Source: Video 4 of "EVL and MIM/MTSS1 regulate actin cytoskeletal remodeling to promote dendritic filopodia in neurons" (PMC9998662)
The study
The authors culture primary cortical neurons from mouse embryos and test what Ena/VASP family proteins, which act in actin filament elongation, do in dendritic filopodia, thin actin-rich protrusions from dendrites.

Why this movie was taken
It compares live wild-type (WT, left) and EVL knockout (KO, right) neurons, EVL being one Ena/VASP protein, at day 12 in high-density culture. Each column shows one dendrite segment. Cells express EGFP-LifeAct (actin filaments) and PSD95-FingR-mRuby2 (postsynaptic density reporter). Top: merge; middle: LifeAct; bottom: PSD95 reporter. In the lower rows the grey scale is inverted, so darker means brighter signal. The caption gives PSD95 as green and LifeAct as magenta, but in the frames green seems to match the LifeAct row and magenta the PSD95 row; check against the single channels. The caption says 30 s interval, 50 min; printed clocks run from 0 to 51 min (WT) and 50 min (KO) over 52 frames, so about 1 min per frame. Scale bar 10 µm.

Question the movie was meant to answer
How do actin protrusions and PSD95 spots behave over time in each genotype?

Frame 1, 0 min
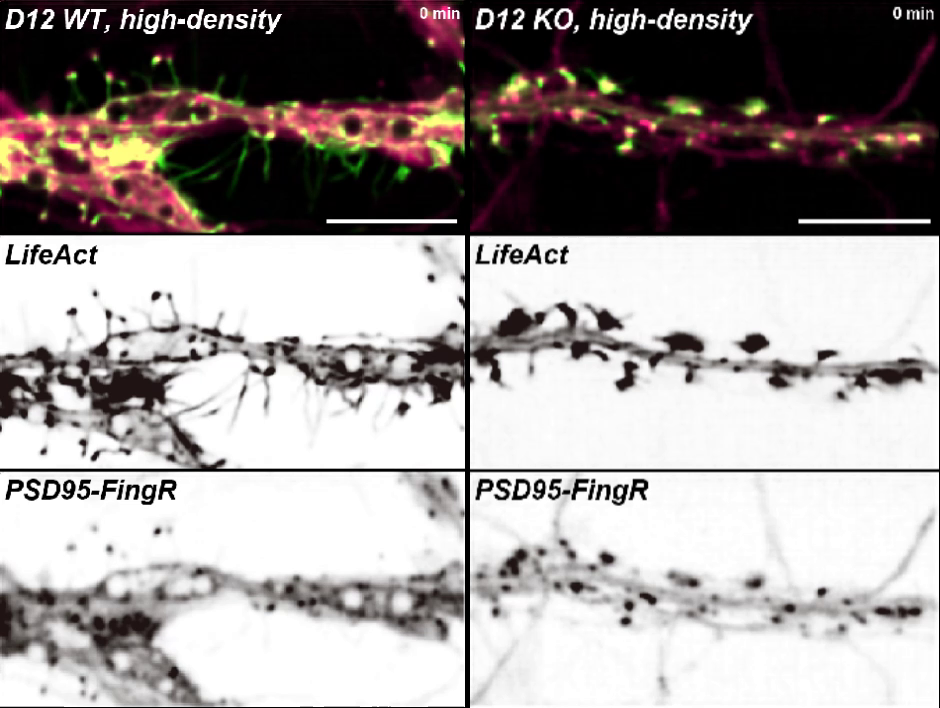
Dendrites of cortical neurons receive excitatory synapses on actin-rich protrusions. Filopodia are thin, built on actin filaments that elongate at their tips, and are thought to search for axons; some mature into spines, with a branched-actin head and a PSD95 scaffold that helps anchor glutamate receptors. Ena/VASP proteins such as EVL favour elongation by keeping barbed ends growing and delaying their capping, so the comparison asks whether losing EVL changes protrusion shape, motility and the placement of PSD95.

At the start, the WT dendrite carries many slender filopodia, some about 5 µm long, especially beside its branch point. LifeAct fills them, but most lack PSD95 spots, as expected for protrusions without a mature synapse. A few on the opposite side end in actin-rich heads with a PSD95 spot, so WT has both kinds. The single channels confirm that the caption's merge colours are swapped.

The KO dendrite instead bears short, broad actin clumps close to the shaft, many with PSD95 spots, and almost no long filopodia. This fits poor filament elongation with branched actin persisting, though one frame cannot show dynamics. The WT segment is also thicker, with round voids excluding both reporters, probably vacuoles, so its health and calibre may contribute to the difference.

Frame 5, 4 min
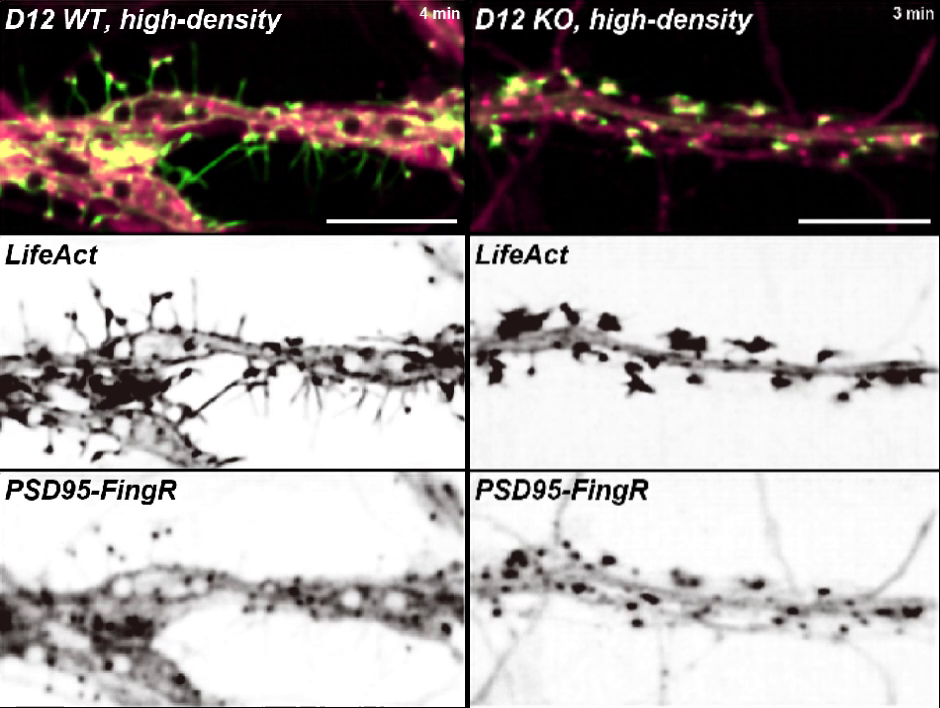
The WT dendrite rebuilds its filopodia within a minute or two, which requires filament growth and disassembly to be fast and locally uneven. In the angle of the branch point, separate thin filopodia converge into one thicker, straight actin strand that reaches across to the base of the branch by 3 to 4 min. They probably zipper together, perhaps through crosslinkers or along an unlabelled axon. Farther along, an actin-rich tip enlarges, bends into a hook, then shrinks to a small spot, while several long neighbours shorten. None of these gains a clear PSD95 spot. The headed protrusions opposite keep theirs, although actin in two neighbouring heads becomes joined.

The KO clumps are not static: their edges spread and put out short spikes, but they stay near the shaft, and most PSD95 spots hold position. Some elongation therefore persists without EVL, perhaps through other Ena/VASP proteins or formins, but no WT-like long filopodium forms here.

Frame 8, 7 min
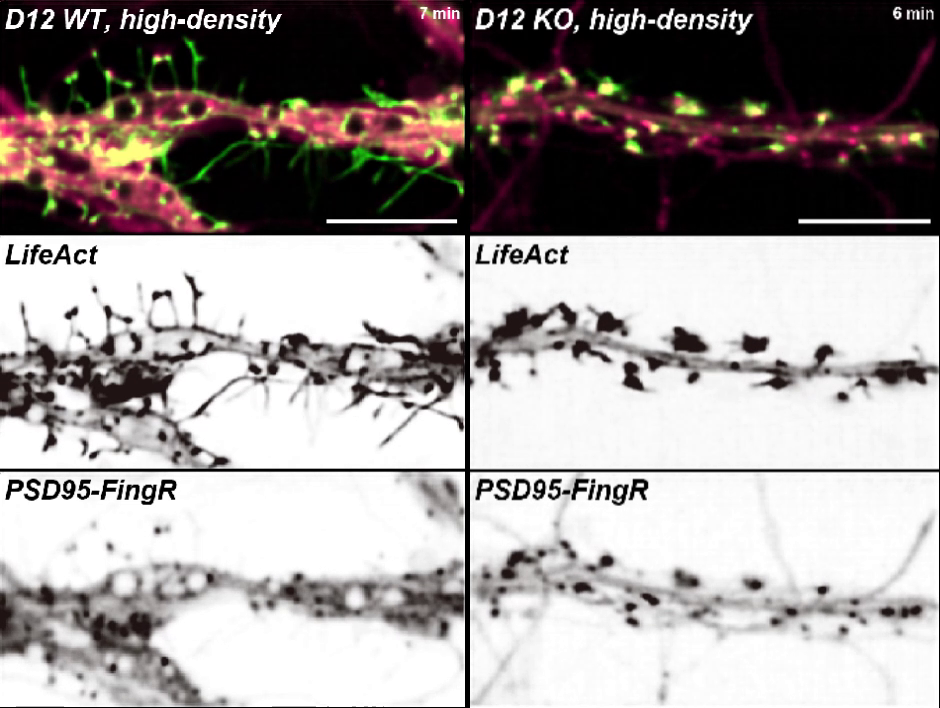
WT filopodia keep exchanging actin within a minute, and structures that looked stable prove temporary. The strand across the branch angle slackens and curves at 5 min, frays into thinner filaments at 6 min, then is a thick bundle again by 7 min, so the filaments probably bundle reversibly rather than being locked together. At the far end of the segment, a straight filopodium about 3 µm long has sprung from the actin-rich mass by 6 min, where none stood at 5 min, and its tip gains about 2.5 µm in the next minute. That fits rapid barbed-end elongation, although two intervals cannot show whether it is sustained. Beside the joined heads, a faint filopodium becomes richer in actin, then develops an irregular, bent tip. Neither acquires a clear PSD95 spot, whereas the joined heads keep theirs: actin remodelling outpaces the scaffold.

KO clumps also remodel, but mostly in place: one with lateral extensions becomes compact, and another extends a short spike. Their PSD95 spots largely persist, suggesting that the scaffold stays anchored while the surrounding actin turns over.

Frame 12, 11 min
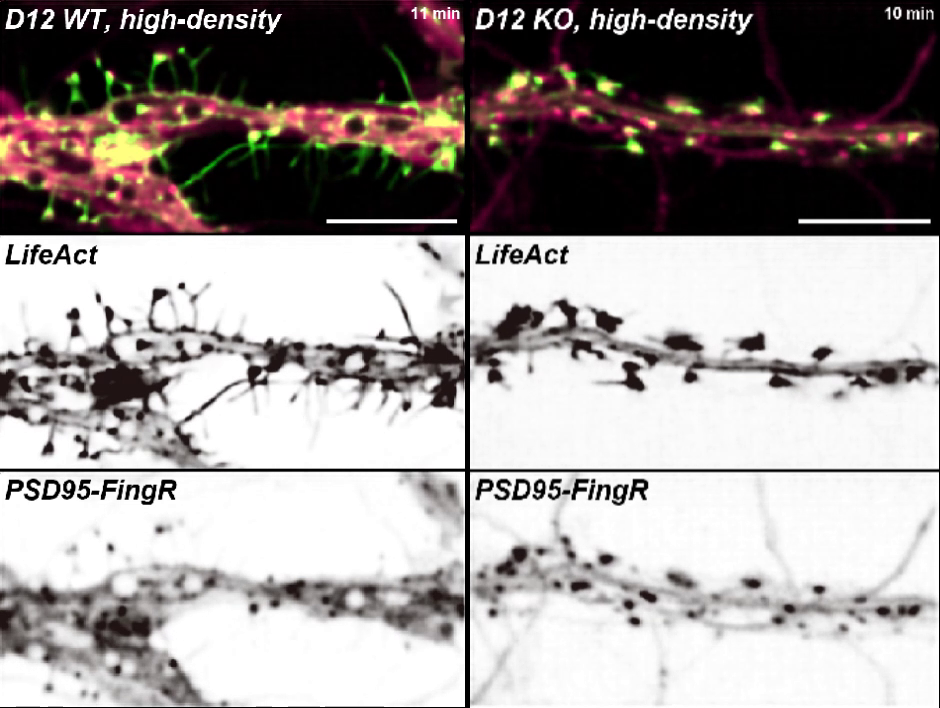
The WT dendrite switches its actin between bundles and broad, veil-like expansions within a minute or two. On the distal underside, long curved filopodia at 8 min give way to a short-lived actin-rich sheet at 9 min, which narrows to a hook at 10 min and leaves short filopodia by 11 min. This suggests a burst of branched actin, probably Arp2/3-driven, followed by collapse or rebundling. The bent-tipped filopodium beside the joined heads likewise broadens into a paddle at 8 min, then thins to a forked stalk. On the distal upper side, a new straight filopodium appears by 10 min and reaches about 5 µm at 11 min, gaining roughly 2 µm in a minute, while the earlier straight one below fades away. The actin link between the heads breaks and re-forms. PSD95 marks none of the transient shapes clearly, but persists in the established heads.

KO clumps flatten, lift and extend short spikes around largely persistent PSD95 spots. They therefore keep remodelling, but without comparable long outgrowth here.

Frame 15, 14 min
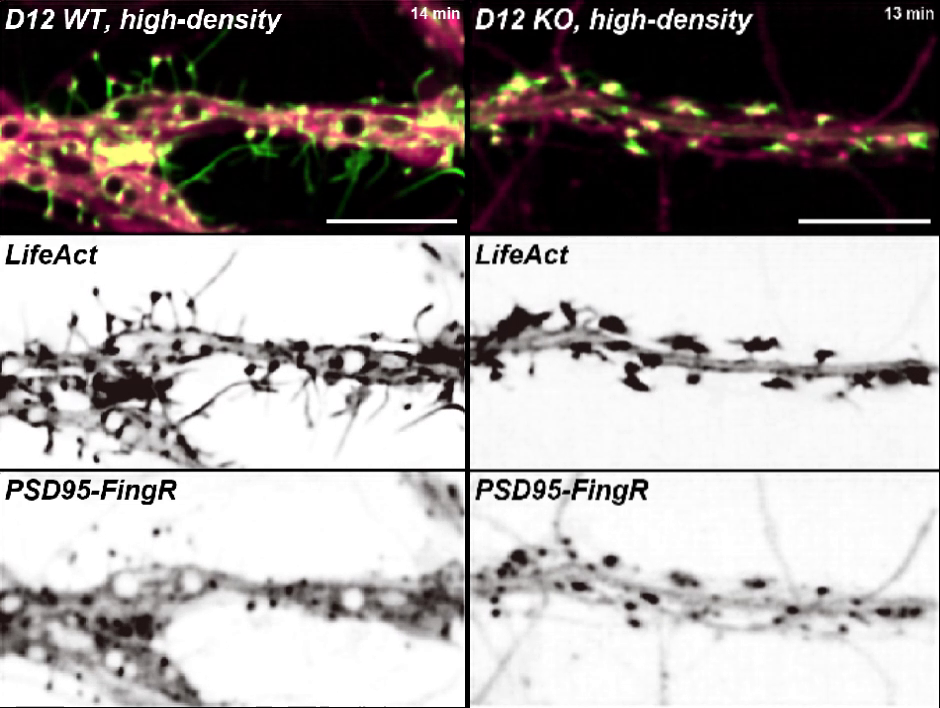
The WT dendrite grows filopodia in bursts while neighbouring ones collapse, so elongation and disassembly are controlled one filopodium at a time. One arm of the forked stalk beside the joined heads lengthens from under 2 µm to nearly 4 µm by 12 min, then more slowly to about 5 µm. Its LifeAct signal thins while an actin-rich knot stays at the fork, perhaps a branched network feeding the outgrowth. Meanwhile the straight distal filopodium weakens, shortens and curls into a hook, probably as tip growth falls behind disassembly or rearward actin flow.

On the distal underside, clustered actin appears at 12 min, sends out a long spike at 13 min, then spreads into a fainter web with a slanted filopodium. Branched actin can therefore probably seed filopodia as well as replace them. PSD95 marks none of these clearly, but persists in established heads.

KO clumps spread sideways: one becomes a broad, angular sheet and another flattens along the shaft. Branching and short spikes thus continue around largely stable PSD95, without comparable outgrowth.

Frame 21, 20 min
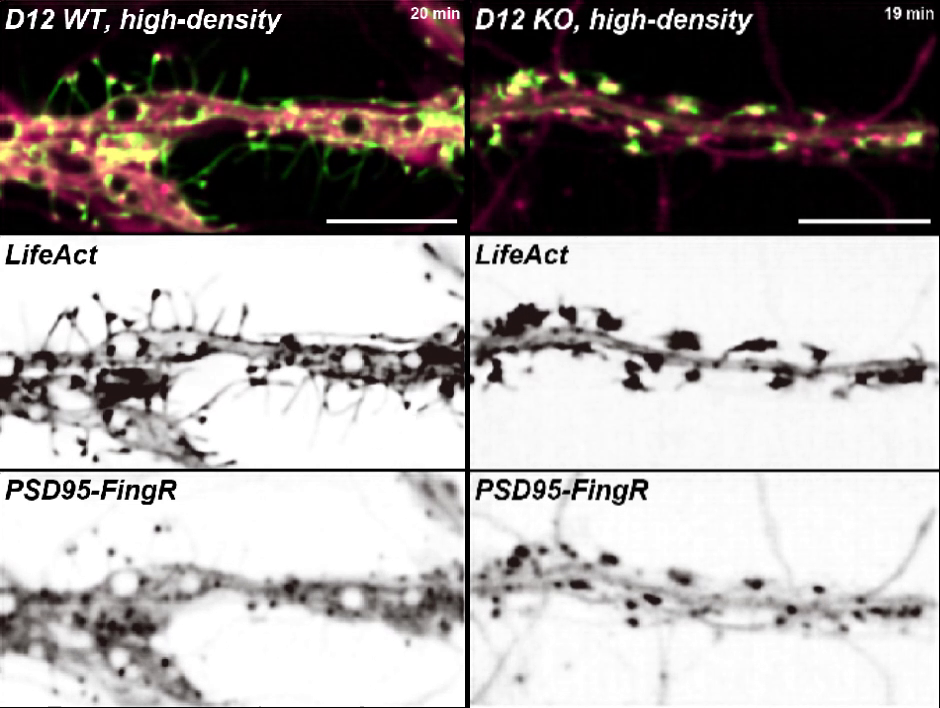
The WT dendrite both replaces filopodia and refills ones it already has. The hooked distal filopodium dims at 15-16 min, regains actin at 17 min, then is gone by 18 min. Meanwhile the far-end actin mass feeds a gently curved filopodium that reaches about 7 µm at 16 min, still extends at 19 min and is lost by 20 min. Near the joined heads, the long arm of the fork fades to a faint thread, while two slender filopodia that have stood on the nearby shaft since the start gain about 1 µm from 18 min; one has an actin-rich tip by 20 min. Some sites thus hold a thin core for many minutes and receive new actin in pulses, while others are cleared completely. A thin actin strand also extends along the shaft.

On the distal underside, the web thickens at 15 min, then resolves into branched stalks and fine filopodia, probably as branched filaments are pruned while some bundles survive. The strand across the branch angle swells near its far end at 16 min, then thins. PSD95 still marks the established heads only.

KO clumps reshape near the shaft: one becomes compact, while another rounds up and then stretches a flat tail. Most PSD95 spots persist, although a large one in the proximal cluster looks split into smaller spots, perhaps through scaffold rearrangement or a focus shift.

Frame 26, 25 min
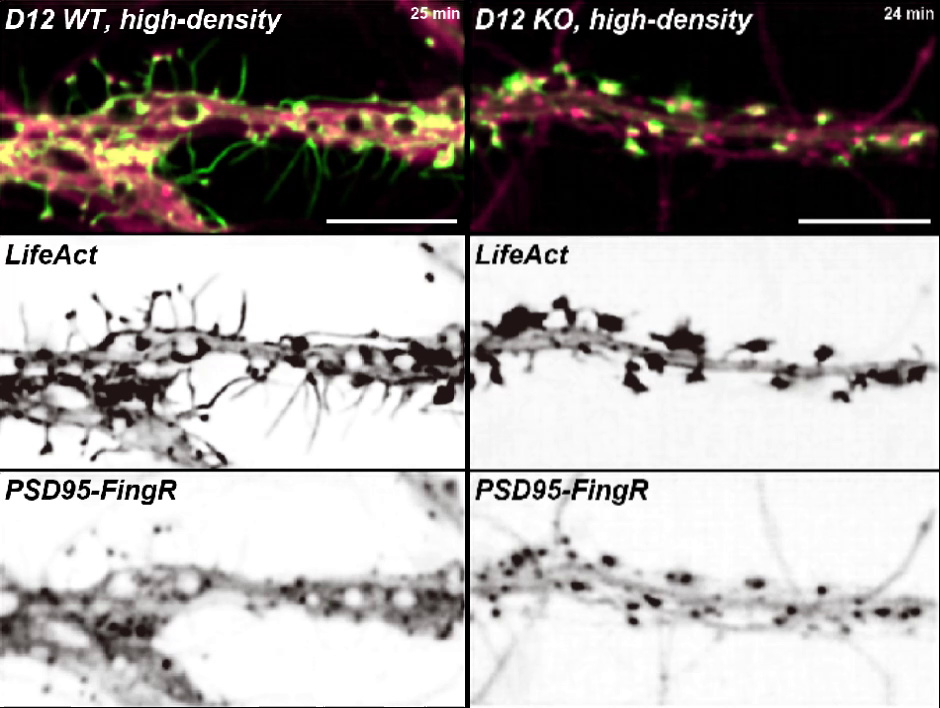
The WT dendrite organises filopodia into a fan: by 22 min, several radiate on the distal underside from a shared actin-rich root, and they are still there at 25 min, some about 5-6 µm long. A brief V-shaped link among them at 21 min is lost. The fan is only partly new. Its slanted member appears after 20 min, but its central, gently curved one has occupied the same place since the start, at about 3-5 µm. The root may therefore be a branched-actin patch that feeds a standing filopodium and starts others beside it. A small round void that excludes both reporters also opens in the shaft next to the root from about 21 min. On the opposite side, one of the long-standing pair grows from about 2 to 3.5 µm between 24 and 25 min after little net gain. The strand across the branch angle thickens again and curves. PSD95 stays with the joined heads, not the fan.

In the KO, the central actin clump swells from compact to broad with a ragged, spiky edge, while its flat-tailed neighbour compacts and a more distal one rounds up. Actin assembly is therefore active without EVL, but it spreads the clump rather than extending long filopodia. PSD95 beneath the swelling clump stays put, though it now looks like a pair.

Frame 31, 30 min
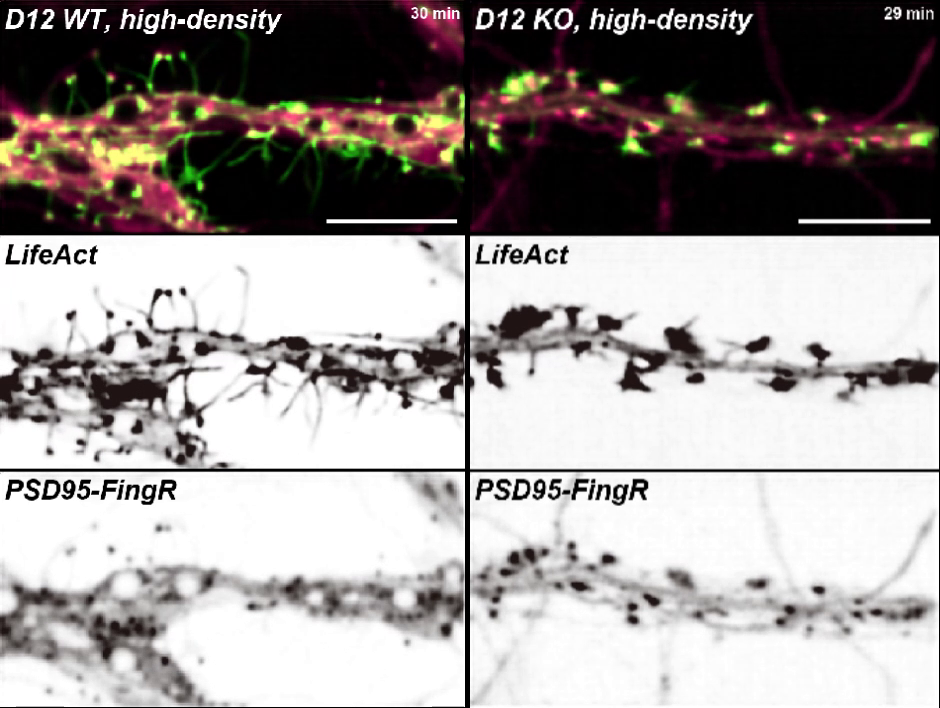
The WT dendrite keeps converting its filopodia from one form to another, and fast growth is short-lived. The upper-side filopodium lengthens from about 3.5 to 5.5 µm by 26 min and peaks near 6 µm at 27-28 min, then dims and its tip bends. Barbed-end growth probably stops keeping pace with disassembly, and the bundle loses filaments while a thin core remains.

Below, parts of the fan become curved and web-like. Beyond it, a slanted filopodium about 5 µm long has appeared by 26 min and reaches 6-7 µm at 27-28 min, but only a separate distal piece remains at 29 min and is gone at 30, suggesting severing or depolymerisation nearer the base, unless it left focus. Meanwhile actin gathers into a spiky patch along the distal shaft at 29 min, then flattens. The strand across the branch angle stays thick to 29 min, then thins while its far end becomes a star-shaped knot. PSD95 stays in the established heads only.

In the KO, the swollen central clump compacts but still puts out a slender spike about 2 µm long at 29 min, gone a minute later. The PSD95 pair beneath it blurs into a broader patch with little change in its summed signal, so the scaffold spread or tilted out of focus rather than being lost; most other spots persist.

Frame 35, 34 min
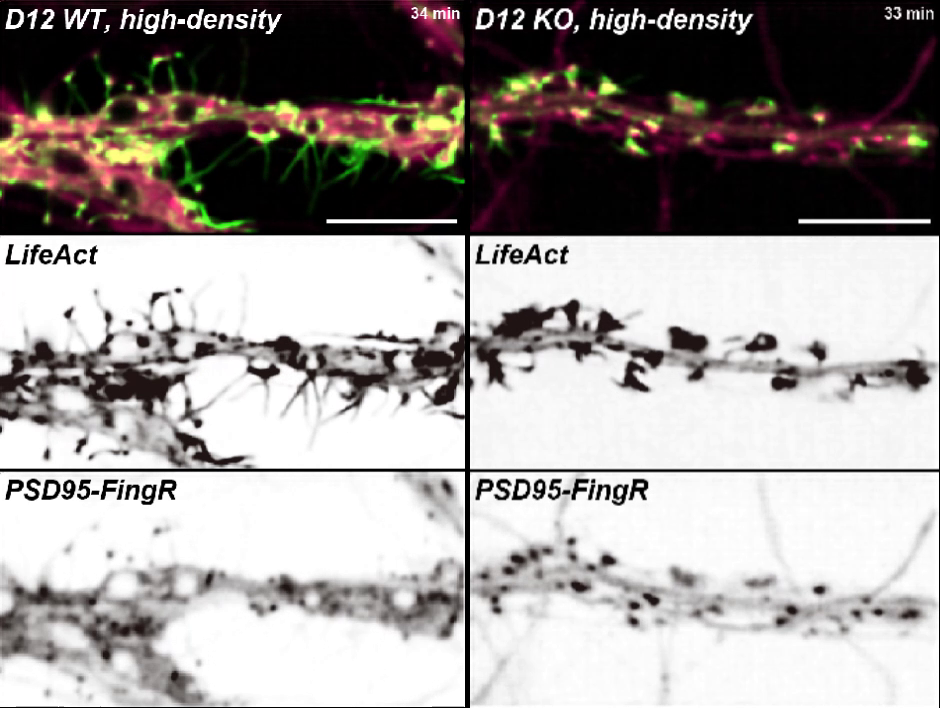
The WT dendrite launches a new outgrowth from the side branch, so its capacity for rapid actin assembly is not confined to the main shaft. A faint, curved extension appears at 32 min and thickens into a strongly LifeAct-positive process about 5 µm long by 34 min. It is broader than a typical filopodium, so filaments are probably being added across its width as well as at its tip.

On the distal underside, the spiky patch sprouts several filopodia at 31-32 min. They converge by 33 min and form a branched web with a long slanted spike at 34 min, again linking branching and bundling. The upper-side filopodium regains actin near its base at 33 min, then dims, so its earlier fading was partly reversible. PSD95 marks none of these clearly.

In the KO, the central clump broadens while the next becomes hollow, and PSD95 beneath both weakens: by 34 min the brightest part has lost roughly a quarter under the first and 40% under the second, while a neighbouring proximal spot keeps its intensity. General bleaching therefore cannot explain it. Scaffold and actin may be rearranging together there, although these two clumps could also have moved out of focus; most other spots persist.

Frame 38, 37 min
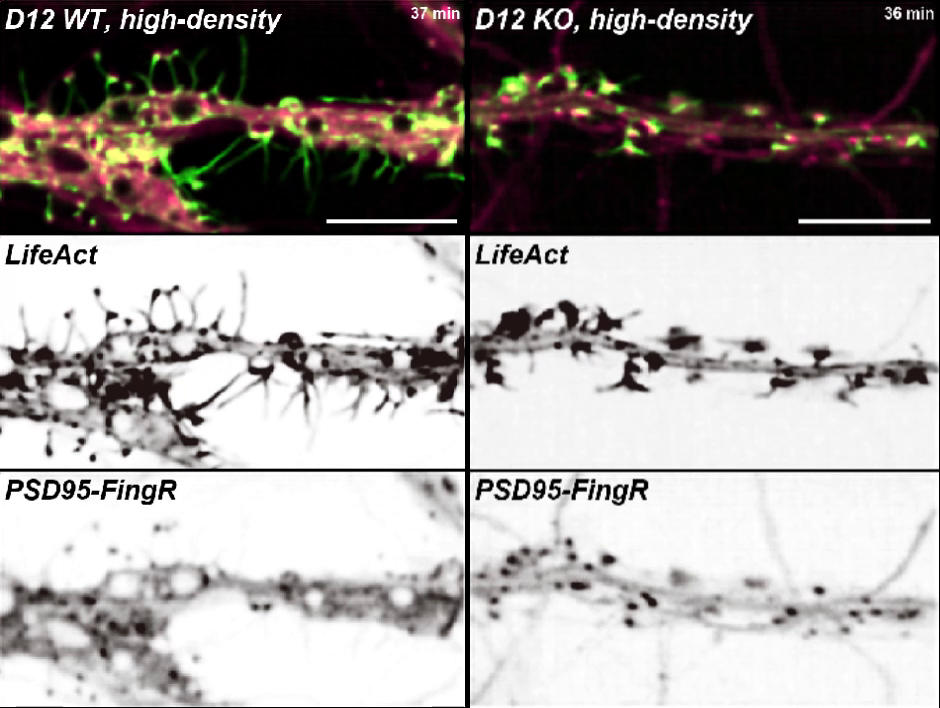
The WT dendrite dismantles one actin outgrowth as it reinforces another nearby. The broad side-branch process thins at 35 min, splays into fine filopodia at 36 min and leaves short spikes at 37 min, so its thickening did not stabilise it. Meanwhile the strand across the branch angle becomes a thick, straight bundle from 36 min, joined to the star-shaped knot; new filaments or renewed bundling could explain this. PSD95 spots sit at its shaft-side root, but not along the strand.

On the upper side, the long filopodium nearly disappears at 36 min and stands straight and about 5 µm long at 37 min. A faint core reached the same length at 35 min and a trace of its tip remained in place at 36, so refilling of a persisting core, or return to focus, is likelier than regrowth from the shaft. Farther proximally, a headed protrusion's stalk briefly fills with actin at 36 min, then thins. The distal underside web resolves into shorter, separate filopodia.

In the KO, the proximal clump divides into smaller clumps, the hollow one flattens and compacts, and lower clumps spread with short spikes. Most PSD95 spots persist, again without WT-like long outgrowth.

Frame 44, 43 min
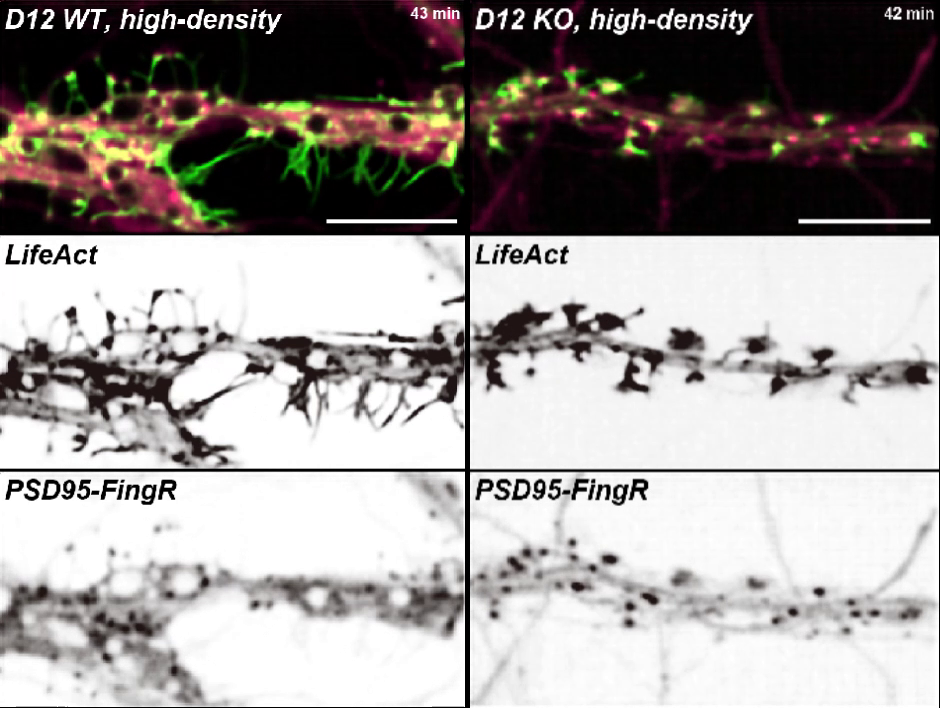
The WT dendrite runs through a growth burst, a partial collapse and a fresh assembly of filopodia on its distal underside. The fan's long-standing central filopodium lengthens from about 5 to nearly 7 µm at 39 min from a forked root, while a neighbour grows to about 4.5 µm with an actin-rich tip. Within a minute the first dims and falls back to about 5-6 µm, and the second gives way to an irregular patch. Growth therefore adds a short-lived extension to a core that survives. Thin filopodia then thicken from 42 min into a crowded, spiky array by 43 min, consistent with branched actin feeding new bundles; the PSD95 spots nearby do not sharpen with it, so a focus shift alone is unlikely. On the upper side, the long filopodium peaks at 38 min, then dims, and its partner shoots up by about 2 µm at 42 min and is short again a minute later. The side branch builds an actin patch at 41 min that splays into filopodia, while the strand across the angle thins, then looks multi-stranded. PSD95 does not clearly enter any of these.

KO proximal clumps spread, nearly merge and partly separate; a distal clump raises a fine spike of only about 1-2 µm by the end. Most PSD95 spots persist, and the two diffuse patches remain diffuse.

